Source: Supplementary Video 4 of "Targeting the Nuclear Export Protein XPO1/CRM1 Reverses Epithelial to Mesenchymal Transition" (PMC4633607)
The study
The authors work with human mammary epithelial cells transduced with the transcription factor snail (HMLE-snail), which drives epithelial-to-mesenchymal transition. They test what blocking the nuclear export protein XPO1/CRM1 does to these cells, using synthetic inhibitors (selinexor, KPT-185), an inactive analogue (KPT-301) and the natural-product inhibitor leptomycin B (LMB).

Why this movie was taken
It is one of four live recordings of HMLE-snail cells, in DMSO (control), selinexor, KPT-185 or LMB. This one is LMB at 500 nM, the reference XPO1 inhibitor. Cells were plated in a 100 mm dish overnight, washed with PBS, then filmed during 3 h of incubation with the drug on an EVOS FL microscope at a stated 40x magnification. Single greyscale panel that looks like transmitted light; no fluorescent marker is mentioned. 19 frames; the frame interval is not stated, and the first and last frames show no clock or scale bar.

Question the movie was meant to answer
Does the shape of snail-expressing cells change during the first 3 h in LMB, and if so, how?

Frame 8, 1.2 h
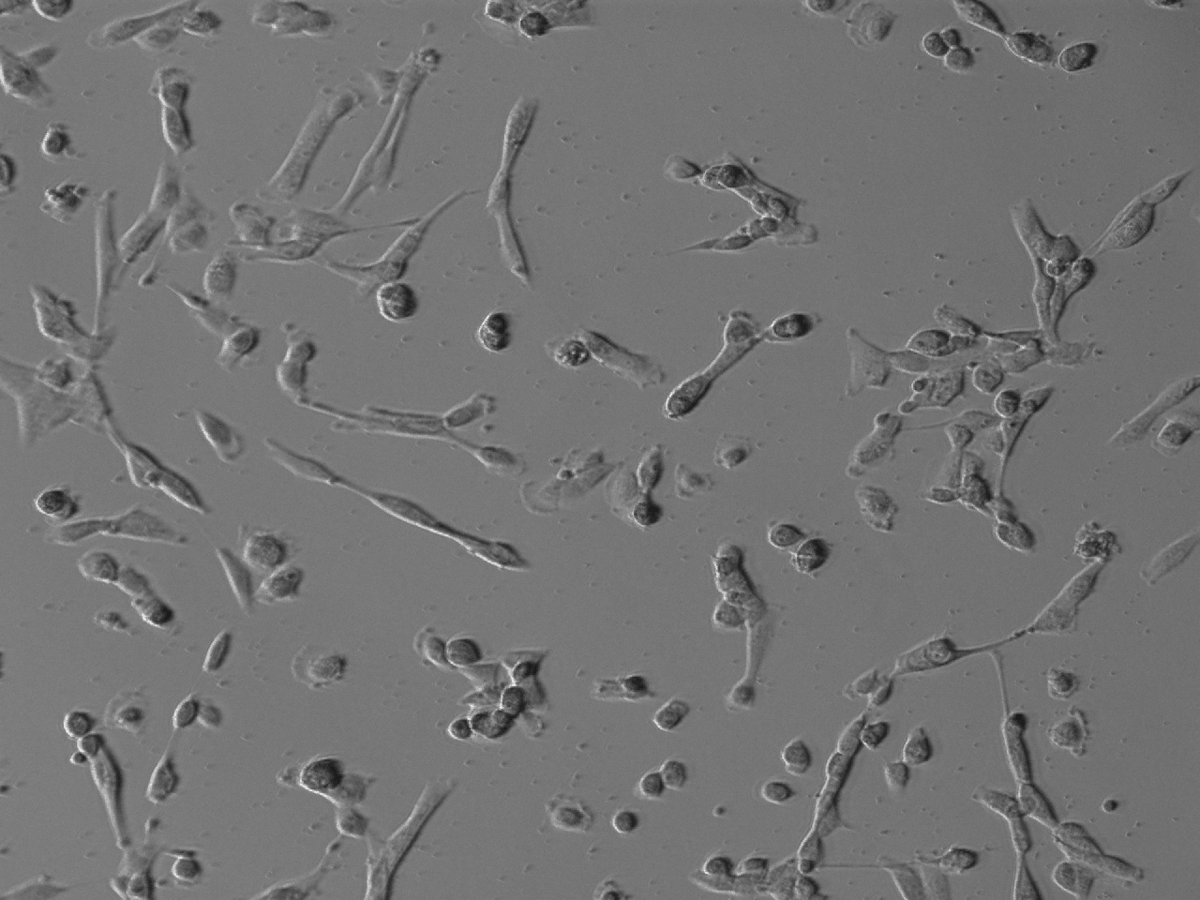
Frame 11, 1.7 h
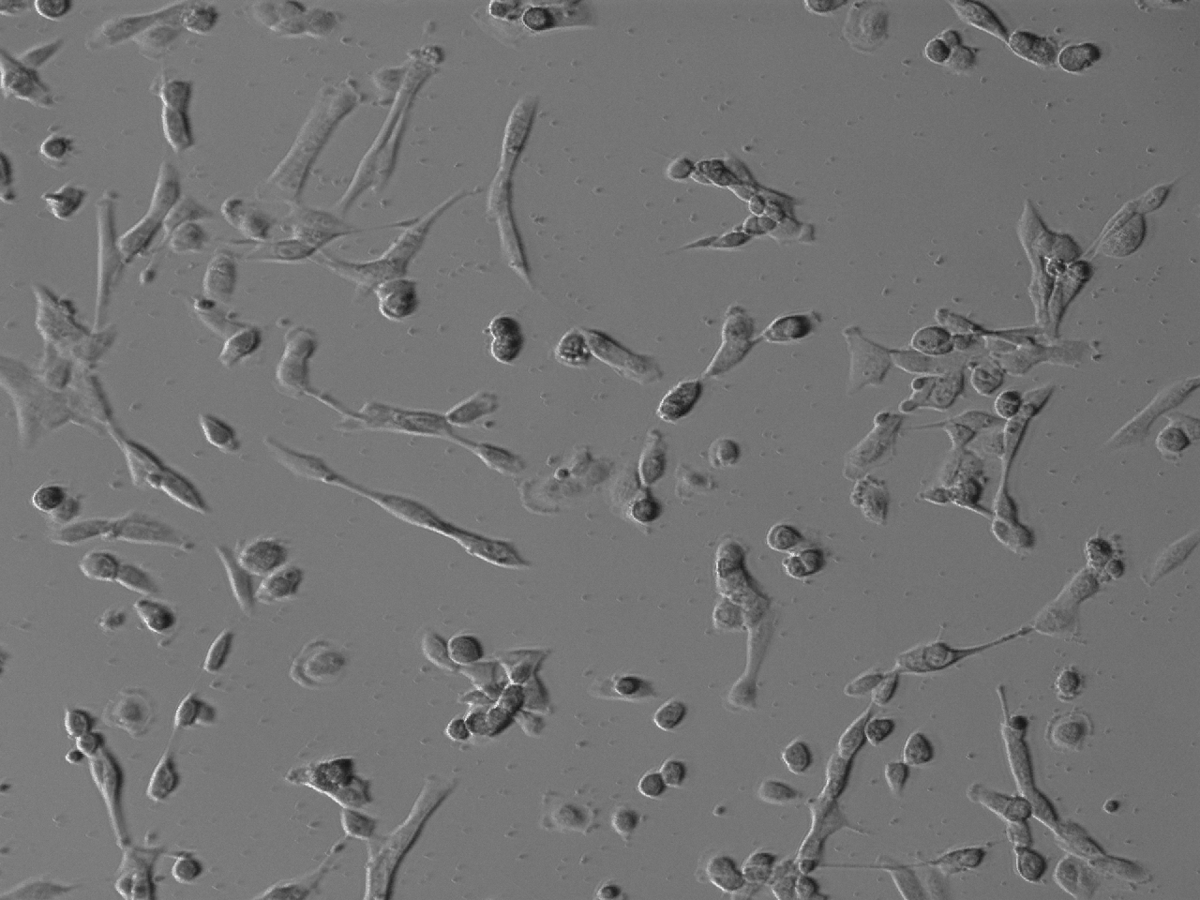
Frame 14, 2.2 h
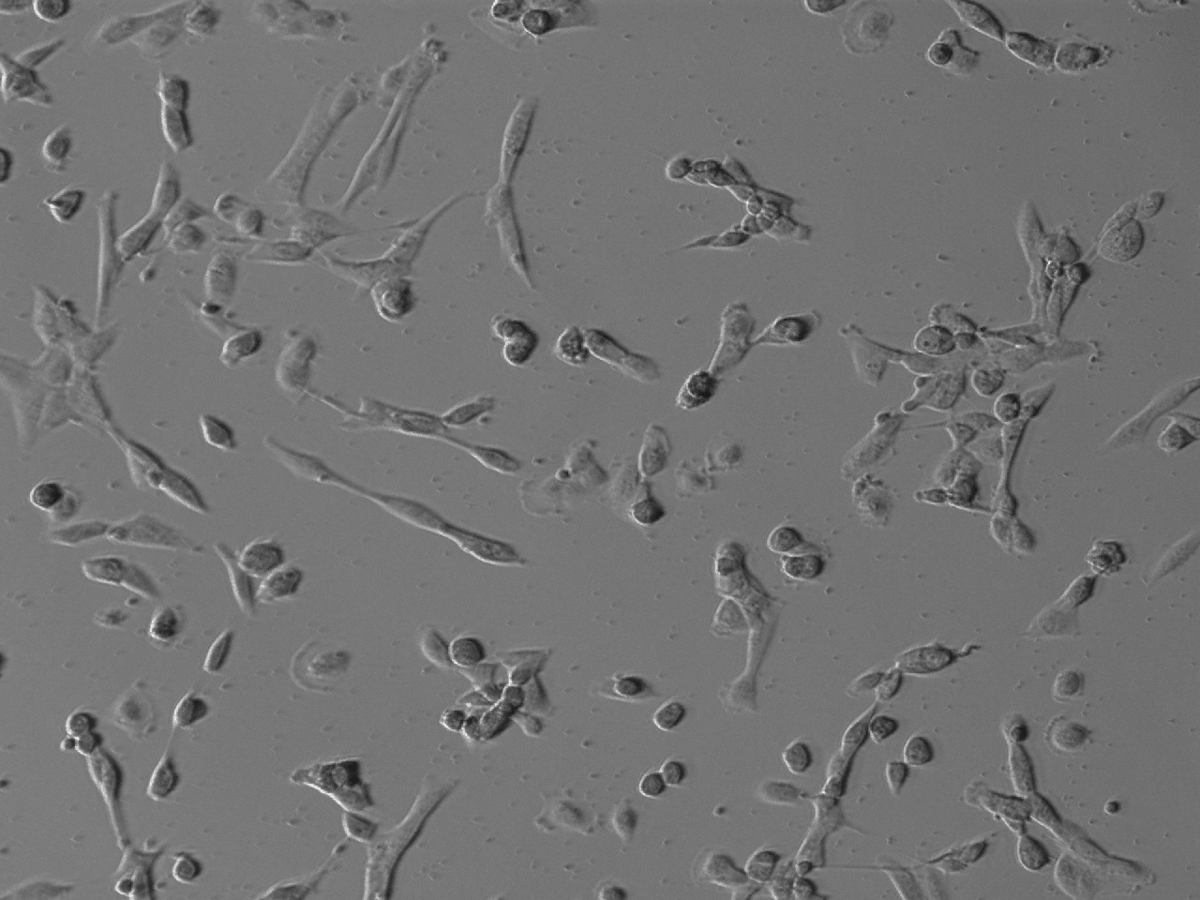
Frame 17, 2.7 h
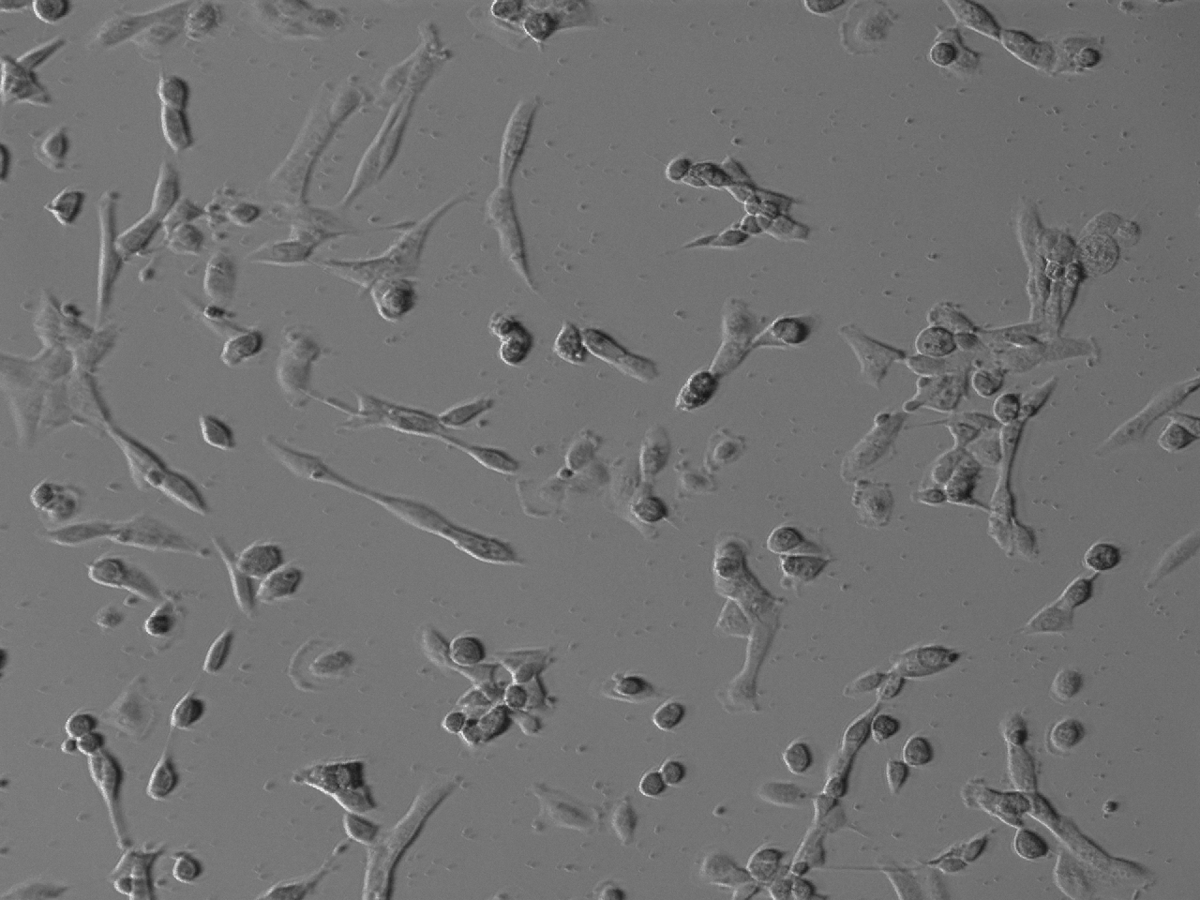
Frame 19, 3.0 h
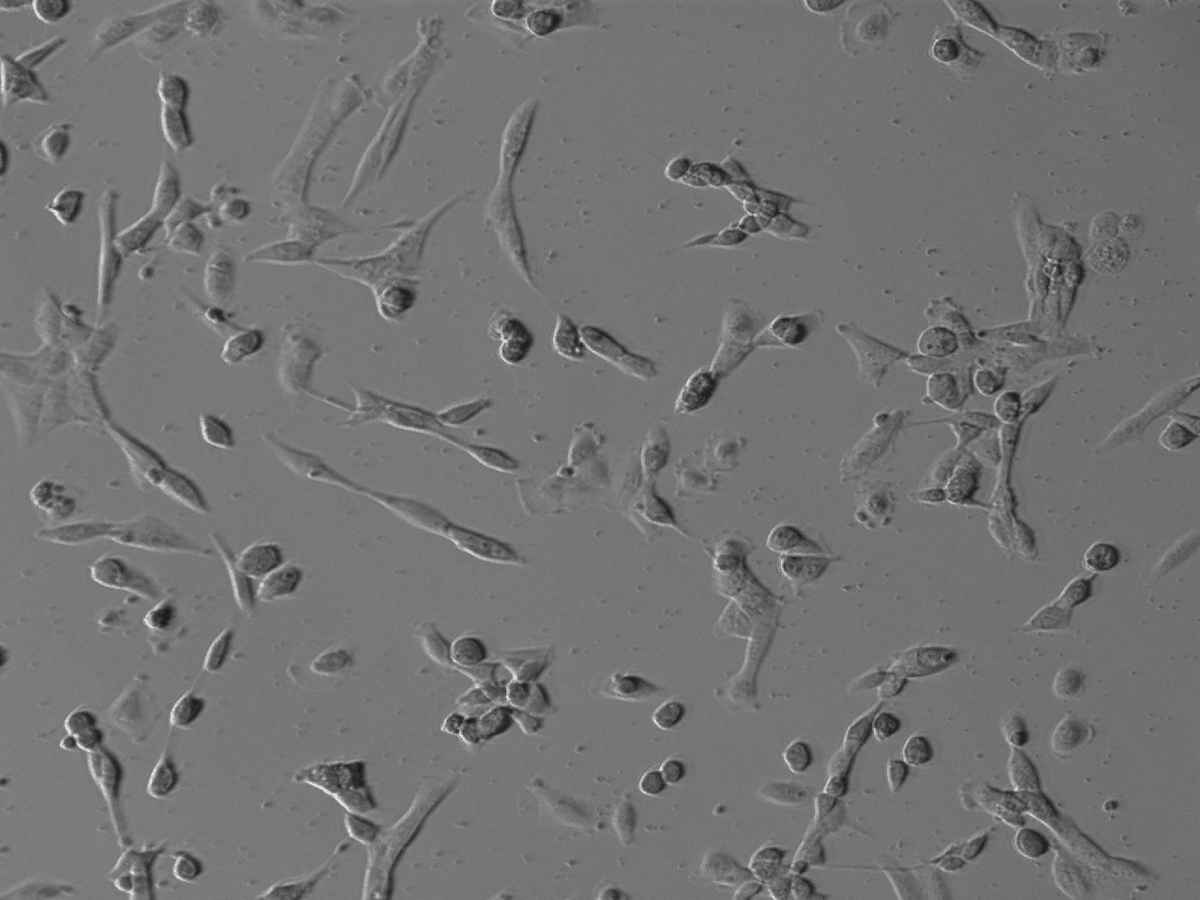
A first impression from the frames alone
A long-rounded cell rebuilds a spindle axis within about one interval, aimed at a neighbouring cluster. Seen: this cell stays compact and dark for more than an hour, shows short points at its lower edge from about 2.3-2.7 h, then at 2.8 h is flat and tapered with a fine tip reaching toward the cluster. A small spike also seems to project from the cluster's facing end at 2.8-3.0 h. Inference: polarisation may be switch-like after a long delay and oriented by a neighbour, by a thin residual tether below visibility, or by chance. The first would mean cell-cell attraction under LMB.

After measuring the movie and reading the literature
A rounded cell points at a neighbour's spike
One cell that had been round for over two hours turned and grew a pointed tip in line with a spike on a nearby clump of cells; an unseen thread between them is the likeliest reason, but no thread was detected, and one such case does not show that cells attract each other.

The tests that would settle this are missing. Nobody imaged membrane or actin in the gap, too few new tips exist to ask whether they aim at neighbours, and my direct search for a thread found none in 0 of 18 frames after the first.

What is seen is one cell. HMLE-snail cells pull in sharply between the first and second frames and then slowly spread again. One dark rounded cell grows a short line in frames 15-17 and a strong stalk in frames 18-19, and a spike stands opposite it on a cluster. Drift is about a pixel. The change is part gradual, part sudden: the long axis turns steadily from 92 degrees in frame 11 to 60 in frame 19, while stalk contrast jumps at frames 17-18 and body width drops at 18-19.

Tip and spike share a line to within a pixel, though their angles differ by 4-6 degrees, across a 15-pixel gap that does not close. A thread too thin to see would explain this most simply, and I give it about 45%. A thick process crossed the region in frame 1. In the selinexor movie one thread fades in the middle while its ends stay visible, and a cell is drawn to a point on it. Both supports have limits. The old process lay about 15 degrees off the axis. The selinexor thread never fell clearly below noise and its ends are fainter than the focal stalk. A third example, a strand in this movie that snaps and is followed by a thin line, may be new growth, because the line lies several pixels off the old path.

Two opposing new protrusions (25%) and chance (25%) remain open. Of two sharp tips compared, one aims at a neighbour and the other, on the adjacent doublet, points into empty space. I saw no repeat of the event in the three other movies, two of which were only partly inspected closely. LMB as the cause is untested.

Respreading along retraction fibres, and bridges left when cells part or made by meeting filopodia, are known; what is left is one further example. The passages of the source paper I read do not mention it. Supplementary Fig. 1 shows this field; by eye its '3 hrs' panel resembles about frame 5, and its LMB dose differs from the video legend. That match still needs computing, but it suggests that the published still omits the later respreading.

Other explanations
A. Two opposing new protrusions (filopodia-like), about 25%. For: no thread detected beforehand, tip and spike appear together in f18, tip advances f15-18, and the ambiguous strand control could also be new growth. Against: the gap does not shrink f18-19 (15.0, 15.1 px); a nub near the spike site in f8 and f14 hints at an older structure, but may be a particle. B. Chance alignment of ordinary respreading, about 25%. For: of 2 new sharp tips from rounded doublets that I compared, only 1 pointed at a neighbour; the other (820,570) points at about 0 deg into open space; alignment was noticed after the fact. Against: alignment with a second spike to within 1 px. C. Artefact (drift, focus, splice), under 2%: particles change every frame and registration is smooth. D. LMB-specific switch or attraction, about 3%: untested, and no DMSO comparison of rounded cells was possible because DMSO cells contract much less; axis rotation is gradual, although body narrowing and stalk contrast do jump.

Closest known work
Nearest: PMC7614879 (opened): daughter cells respread along retraction fibres that keep a memory of former shape. Same: rounded cells regain an axis along residual attachments. Differs: mitosis, fibres imaged, no XPO1 inhibitor, no neighbour's spike. PMC10165398 (opened): interphase cells rounding on partial de-adhesion leave retraction fibres and can respread; differs: enzymatic detachment of HeLa, adhesions slip. PMC13237313 (opened; review): bridges form by filopodium-like extension or by touching cells moving apart, and N-cadherin double filopodial bridges occur in HeLa; it covers both the leading explanation and rival A, in other cells. What is left as new: one example of such an alignment in an HMLE-snail cell under LMB, with its mechanism unknown. Searches found no paper on this event, by title and abstract only.

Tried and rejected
Line search across the gap for a tether: best values 1.2-2.4 in f2-15 against four null positions each (0.7-3.9). In f3, f5, f10, f14 and f15 the value exceeds all four nulls by 0.08-0.53; not counted, as the best lines mostly start at the cell's halo and four nulls are too few. f16 (3.36 against at most 1.9), and gap signals in f12 (4.4), f13 (9.4), f16 (9.6) and f17 (4.3), are attributed to drifting particles; particles are visible there in the zooms, but a thread under a particle cannot be excluded. Time order checked: correlation with frame 1 falls from 0.329 (f2) to 0.153 (f19). Direction-versus-neighbour statistics not done: only 2 comparable tips.

